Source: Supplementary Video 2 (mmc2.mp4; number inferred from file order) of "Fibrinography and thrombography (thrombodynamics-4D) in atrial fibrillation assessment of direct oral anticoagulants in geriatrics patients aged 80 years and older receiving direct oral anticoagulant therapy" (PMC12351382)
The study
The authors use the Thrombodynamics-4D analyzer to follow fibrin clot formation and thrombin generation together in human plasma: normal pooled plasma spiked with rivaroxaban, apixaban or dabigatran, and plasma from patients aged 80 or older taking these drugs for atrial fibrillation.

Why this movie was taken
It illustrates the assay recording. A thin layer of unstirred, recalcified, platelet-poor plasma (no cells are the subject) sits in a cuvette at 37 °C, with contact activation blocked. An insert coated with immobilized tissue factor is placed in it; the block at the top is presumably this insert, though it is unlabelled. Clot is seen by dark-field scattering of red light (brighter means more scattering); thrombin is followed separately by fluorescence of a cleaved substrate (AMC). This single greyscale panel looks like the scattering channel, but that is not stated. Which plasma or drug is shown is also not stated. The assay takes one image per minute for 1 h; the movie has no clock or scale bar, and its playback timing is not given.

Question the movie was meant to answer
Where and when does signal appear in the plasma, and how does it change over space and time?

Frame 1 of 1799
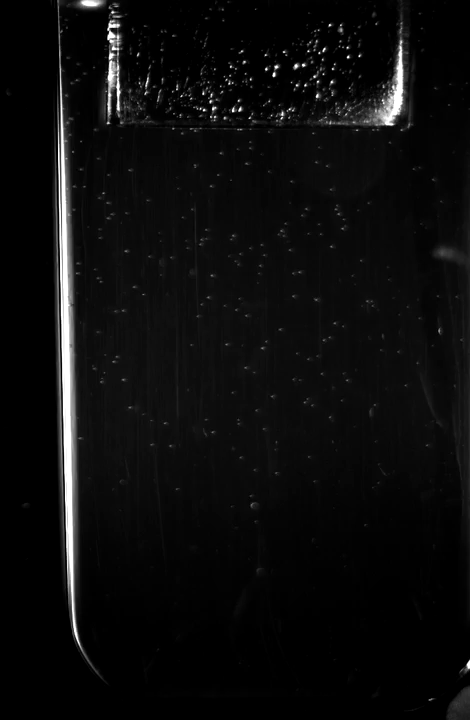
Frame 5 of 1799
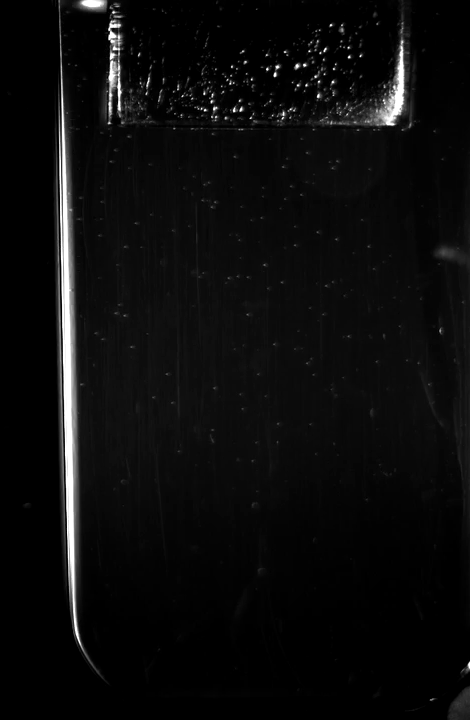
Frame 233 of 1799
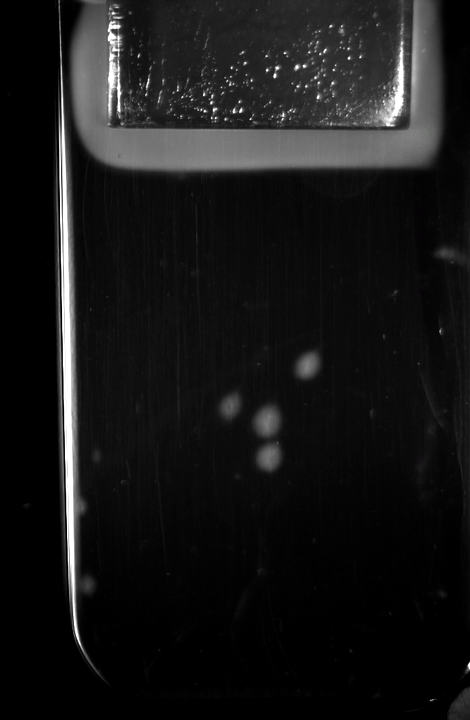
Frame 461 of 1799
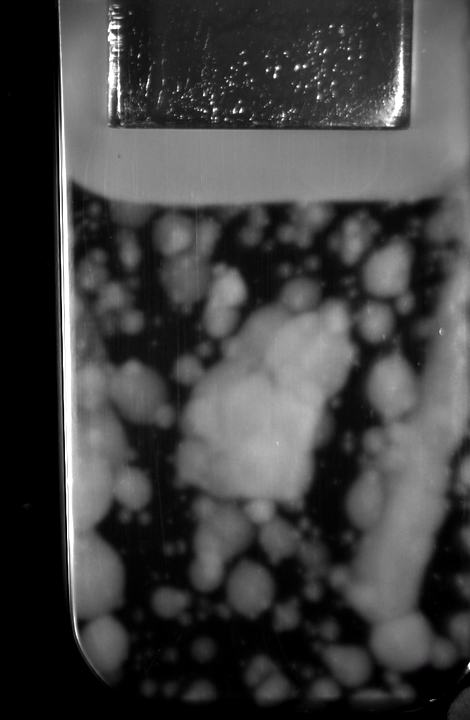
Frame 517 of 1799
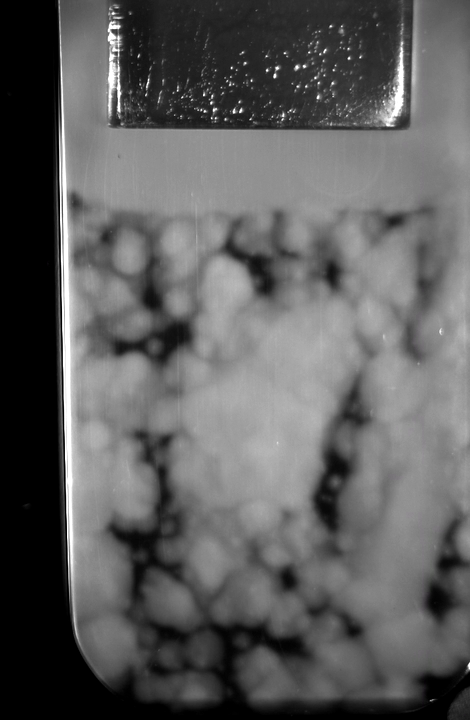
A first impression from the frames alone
Spontaneous clotting looks two-phased: a compact quartet ignites early, then a burst of foci appears across the plasma. Seen: four foci close together are visible far ahead of the tissue factor front early on (first traced to about frame 70, clear at 154). For a long stretch only a few wall foci and a faint side strand join them. Between about frames 257 and 411 dozens of foci then appear through the whole layer, including just ahead of the front. Inference: one continuous seed population igniting at random would give a smoother recruitment. Two phases suggest a few strong seeds, perhaps fragments of one procoagulant particle, followed by a plasma-wide loss of inhibition (for example slow build-up of factor XIa or IXa until many weak seeds cross threshold together). The apparent burst could partly be a visibility threshold combined with steady growth.

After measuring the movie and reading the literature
Early clot quartet, then accelerating spontaneous clotting
In one of three recordings from one patient, four drifting specks clotted very early and close together, but in all three recordings the many later clots appear along an accelerating curve, so two separate phases are not shown.

Plasma from an elderly patient on rivaroxaban clots at the tissue factor insert and also at isolated points in the liquid. The first reader saw four early points close together, then a burst, and proposed two phases.

What needs saying first: the tests that would show cause (removing particles, blocking factor XIa, IXa or tissue factor) cannot be run on a movie, and the quartet occurs in 1 of 3 recordings, all from one patient.

The four points are real. They can be followed back to frames 43-55 and they drift. At first detection they are up to about 200 pixels apart, yet closer than chance (p = 0.011); mean separation then falls from 104 to 64 pixels. Drift tightens the group. The fragments-of-one-particle idea is weakened but not excluded, and random independent seeds do not explain the grouping either.

The burst is a ramp: visible peaks go from 5-6 to 15, 32, 50 and 124 over frames 205-421, with false foci from the side strand. With all 131 onsets, one exponential fits and an early pulse adds nothing. With wall and strand foci removed (92 onsets), the four are in excess (p = 0.005-0.013), a gap follows (p = 0.03), and a pulse improves the fit slightly. These tests were chosen after seeing the movie, and the answer depends on counting wall foci.

Both other movies show accelerating recruitment (3 of 3 in all), and neither shows an early group or excess. Varied seed strength with a smoothly rising ignition rate accounts for all three.

Late foci are not old, slow foci: 19 of 23 brighten faster than every member of the quartet (median 33 against 39-54 frames, p = 0.006). This could mean plasma activity rises with time, and it counts against a constant plasma. But the difference is not significant in the other movies (p = 0.27 and 0.085), the tissue factor front does not speed up through the ramp, and the liquid's background is flat to frame 361. A plasma-wide switch is not shown.

The paper reports only one time to spontaneous clotting per sample; its other figures plot thrombin. The nearest work, PMC7259734, lists centre number against time and reports varied centre activity in the same assay; PMC3909194 gives the microparticle and IXa/XIa mechanism. What remains is one unreplicated grouped quartet. Replicates of the same plasma, with and without high-speed centrifugation, would decide.

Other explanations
1. Two populations (a few strong seeds, then plasma-wide loss of inhibition): about 20%. For: interior gap 88-199, AIC 3.7 better, early excess. Against: wall foci (139, 145, 175) fill the gap and remove the AIC gain; 0 of 2 other movies show it.
2. Quartet from one broken particle or clump: about 15%, may overlap with 1. For: grouped at first detection (p = 0.011). Against: up to about 200 px apart then and converging, not spreading; positions before frame 43 unresolved.
3. Smooth rise of plasma activity: about 40%, compatible with the best explanation. For: faster late rise in main, accelerating recruitment in 3 of 3. Against: steady front; rise-time trend not significant in mmc1 and mmc3 (p = 0.27, 0.085). Onset-rise rho = -0.84 over all main onsets is biased by crowding and censoring.
4. Visibility threshold, late foci as old as the quartet but slower: under 5%. Late foci brighten at least as fast from the same level; 19 of 23 are faster than every quartet member.
5. Recording artefact: under 5%. No splice seen beyond settling at frames 1-4. The fragmented strand does inflate counts.

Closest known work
Nearest: PMC7259734 (opened in part). Same assay; lists number of spontaneous centres against time, corrected for lost volume (S1 Fig, legend only seen; curves not available to me), reports variation in centre activity within a test (33-65%), and suggests larger fragments or aggregates as seeds. Differs: microparticles added to depleted normal plasma.
PMC3909194 (opened in part): isolated spontaneous clots in patient plasma, attributed to contact-activating microparticles with IXa/XIa, reduced by 16,000 g. No onset distribution in the passages read.
PMC12758956 (passages only): TD-4D with anticoagulants; number of spontaneous clots falls after nadroparin. No onset kinetics in those passages.
Left as new: onset times in three recordings of one rivaroxaban patient, and one early grouped, drifting quartet (n = 1).

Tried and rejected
Raw peak counts as a burst: rejected, strand and merging clots add false peaks. Flow mapping to show that seeds were gathered by convergence: failed, 6-9 tracks per window, divergence about 0, so gathering by drift rests on the seeds' own paths. First Mann-Whitney test used hand-listed values; replaced by the unselected list. Rho = -0.84 as proof of activation: not accepted. Radius extrapolated to zero: not done, early foci are unresolved; onset at a fixed level is used, so true ignition times are not measured. Minutes: not given, playback timing is unstated.

